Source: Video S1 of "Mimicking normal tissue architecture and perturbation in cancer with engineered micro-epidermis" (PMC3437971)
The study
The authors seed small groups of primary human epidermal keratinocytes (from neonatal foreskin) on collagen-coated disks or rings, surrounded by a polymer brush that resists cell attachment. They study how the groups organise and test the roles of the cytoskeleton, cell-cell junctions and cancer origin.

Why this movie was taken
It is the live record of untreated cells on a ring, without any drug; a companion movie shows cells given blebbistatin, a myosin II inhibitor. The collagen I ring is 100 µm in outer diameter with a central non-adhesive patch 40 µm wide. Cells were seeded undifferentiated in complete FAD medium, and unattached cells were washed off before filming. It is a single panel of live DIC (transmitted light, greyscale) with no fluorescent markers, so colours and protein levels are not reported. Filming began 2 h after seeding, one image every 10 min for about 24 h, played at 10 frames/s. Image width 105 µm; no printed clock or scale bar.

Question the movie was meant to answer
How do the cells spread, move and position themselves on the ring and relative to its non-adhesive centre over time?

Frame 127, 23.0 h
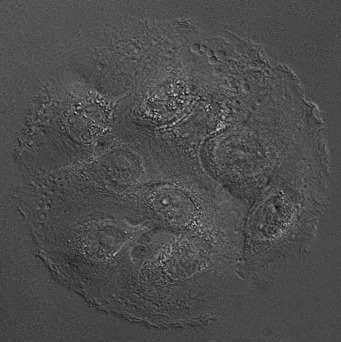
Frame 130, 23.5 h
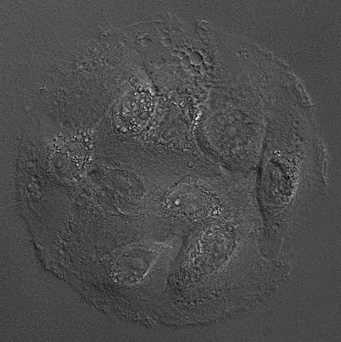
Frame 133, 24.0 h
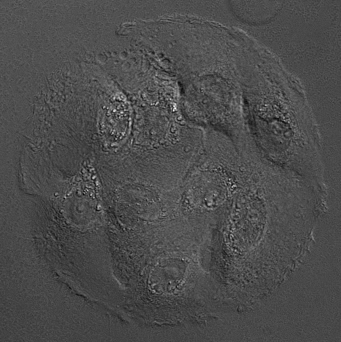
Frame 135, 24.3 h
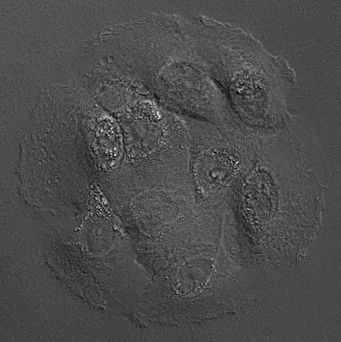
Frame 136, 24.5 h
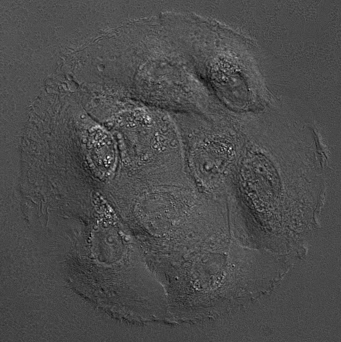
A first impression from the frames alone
Faster circulation accompanies loosening: compact cells with retracting rears replace the pinwheel sheet. Seen: at 17-20 h wedge-shaped cells with straight shared borders turn nearly as one body, about 30° per hour in the notes. From 23 h, outer cells become thicker and spindle- or teardrop-shaped, rears tear free with fine threads, bare-looking notches open at the rim, and neighbours refill them, while the noted speed rises to about 50° per hour. Established: strong cell coupling is often linked to coherent rotation. Inference: here speed rises as cohesion appears to fall, so adhesion turnover and rear release may limit speed more than coupling does. This may be a change from sheet-like to head-to-tail streaming, from maturing contractility, matrix deposition or culture stress.

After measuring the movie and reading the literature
Turning skin-cell island speeds up, still together
In one filmed island of nine human skin cells, all nine turned faster in the last hours while their shapes grew thicker and some rears pulled away, and the group showed no clear loss of coordination, though how strongly the cells stuck together was not measured.

What could not be tested comes first: there is one island, no adhesion or myosin marker, no low-light control, and the blebbistatin movie would not open. The cause is therefore untested.

The acceleration is real in this island. It turns counter-clockwise at about 30° per hour from 17 to 20 h and climbs from 21.2 h to about 52° per hour at 24-26 h. All nine of nine nuclei are faster at the end, and outer ones go from about 15 to 26-29 µm/h. Synthetic rotations are read back correctly. The shape change is also visible: thicker spindle or teardrop cells, threads and rim notches, with relief rising gradually from about 16 h. Bare rim stays small and was lowest when acceleration began.

The step from this look to falling cohesion is not supported. One rigid rotation explains 93% of nuclear motion before 22 h, 91% at 22-23 h and 95-97.5% later. Neighbour links are lost 7 times in 4.5 h and then 3 times in 3 h, and gained at equal rates; the counts are too small to show a difference. Seven of nine cells keep their cyclic order; one overtakes a neighbour and one moves to the centre.

Several results point the other way. After 21 h, bare rim rises with speed (rho 0.85, autocorrelated; no relation from 15 h). Relief rises slightly before speed. Non-rigid motion reaches 5.8 µm/h from 3.2 before ending at 3.6, angular speeds spread out at 22-23 and 24-25 h, and texture is kept less well over one hour. Rigid fractions also rise simply because rotation grows. I therefore claim that coherence is not clearly lost, not that it increases.

My inference, at about even odds, is growing polarity alignment and propulsion in a still-coupled group, with rear retraction alongside. Weaker junctions or faster rear release remain possible, because coherence is not adhesion strength.

The source paper reports concerted circular motion and its inhibition by blebbistatin; I found no speed curve or late acceleration in the passages, Figs 1-3 or supplement text. The nearest paper opened has HaCaT sheets gaining speed and order together; in mouse keratinocytes, stronger adhesion brings coordination but lower speed. What is left as new is a single late acceleration with a shape change in a small island: a new case of a known behaviour, of modest interest.

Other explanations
1. Weaker cell-cell adhesion releases a brake (first reader; about 20%). For: notches and spindle cells; speed and bare rim correlate after 21 h (rho 0.85) and hourly changes covary (r about 0.8 at lag 0, broad over lags and autocorrelated); more adhesion goes with lower speed in mouse keratinocytes. Against: acceleration begins before bare rim reopens; no clear coherence loss, whereas weaker adhesion lowers coordination in that study. Adhesion is unmeasured, so this is not excluded.
2. Rear (cell-matrix) release or matrix conditioning limits speed (about 20%). For: torn rears and threads, and the same bare-rim correlation. Against: the 15-17.5 h speed rise shows no obvious rear tearing by eye, though bare rim was slightly up then (3.4 to 5.1%). No adhesion marker.
3. Culture or light stress (about 7%). For: thicker, vacuolated cells. Against: motion becomes faster and stays coordinated. No low-light control.
4. Artefact in timing, drift, focus or contrast (about 3%). Brightness is steady, background noise variance flat, synthetic rotations recovered, and frame-to-frame match after de-rotation improves from 0.43 to 0.54, which a longer interval would not give.

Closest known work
Nearest: PMC11023523 (passages opened): HaCaT keratinocyte monolayers after serum release; speed and velocity order rise together as vortex defects vanish; weakening cell interactions impedes ordering. Same: keratinocytes going faster while coordinated. Differs: millimetre sheets, acute serum trigger. Left as new: the late acceleration of one nine-cell primary island on a 100 µm ring, with thickening and rear retraction.
PMC8307614 (opened): mouse keratinocyte layers; more adhesion gives more coordination but lower speed. Same: the trade-off the reader invokes. Differs: imposed calcium, and less coordination when faster.
PMC4686989 (opened): model of confined sheets, citing solid-body rotation of small tissues; stiffer adhesion gives robust annular rotation. Differs: simulation.
PMC9943890 (opened): T84 clusters turn like a disc. Differs: freely growing colonies.
PMC4824460 (opened): model of pairs and swirls on micropatterns.
PMC8492311 (opened): GRHL3 relaxes keratinocyte adhesion at wound fronts. Differs: no rotation.
PMC6904747 and PMC3628097 (opened): keratinocyte colony speed and EGF/ERK motility; no matching result found.

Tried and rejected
Drift, noise and contrast as the source of the speed rise. Optical flow as a speed estimate: about a third low against polar tracking at 17-20 h, so trends only. Three-frame lag reads 35-40°/h after 22 h because its search window caps at 40. One-hour texture correlation falls from 0.16 to 0.08; at equal turn angle it rises; neither is decisive because DIC shading changes with angle and equal angle takes less time when faster. Lag correlation of rim and speed is too broad to order events. Forward tracking missed hand key points by up to 19 px, and 36 px for cell I at frames 139-145, so tracks blend forward and backward passes and cell I was interpolated. Head-to-tail streaming was not tested directly. The blebbistatin movie could not be opened.

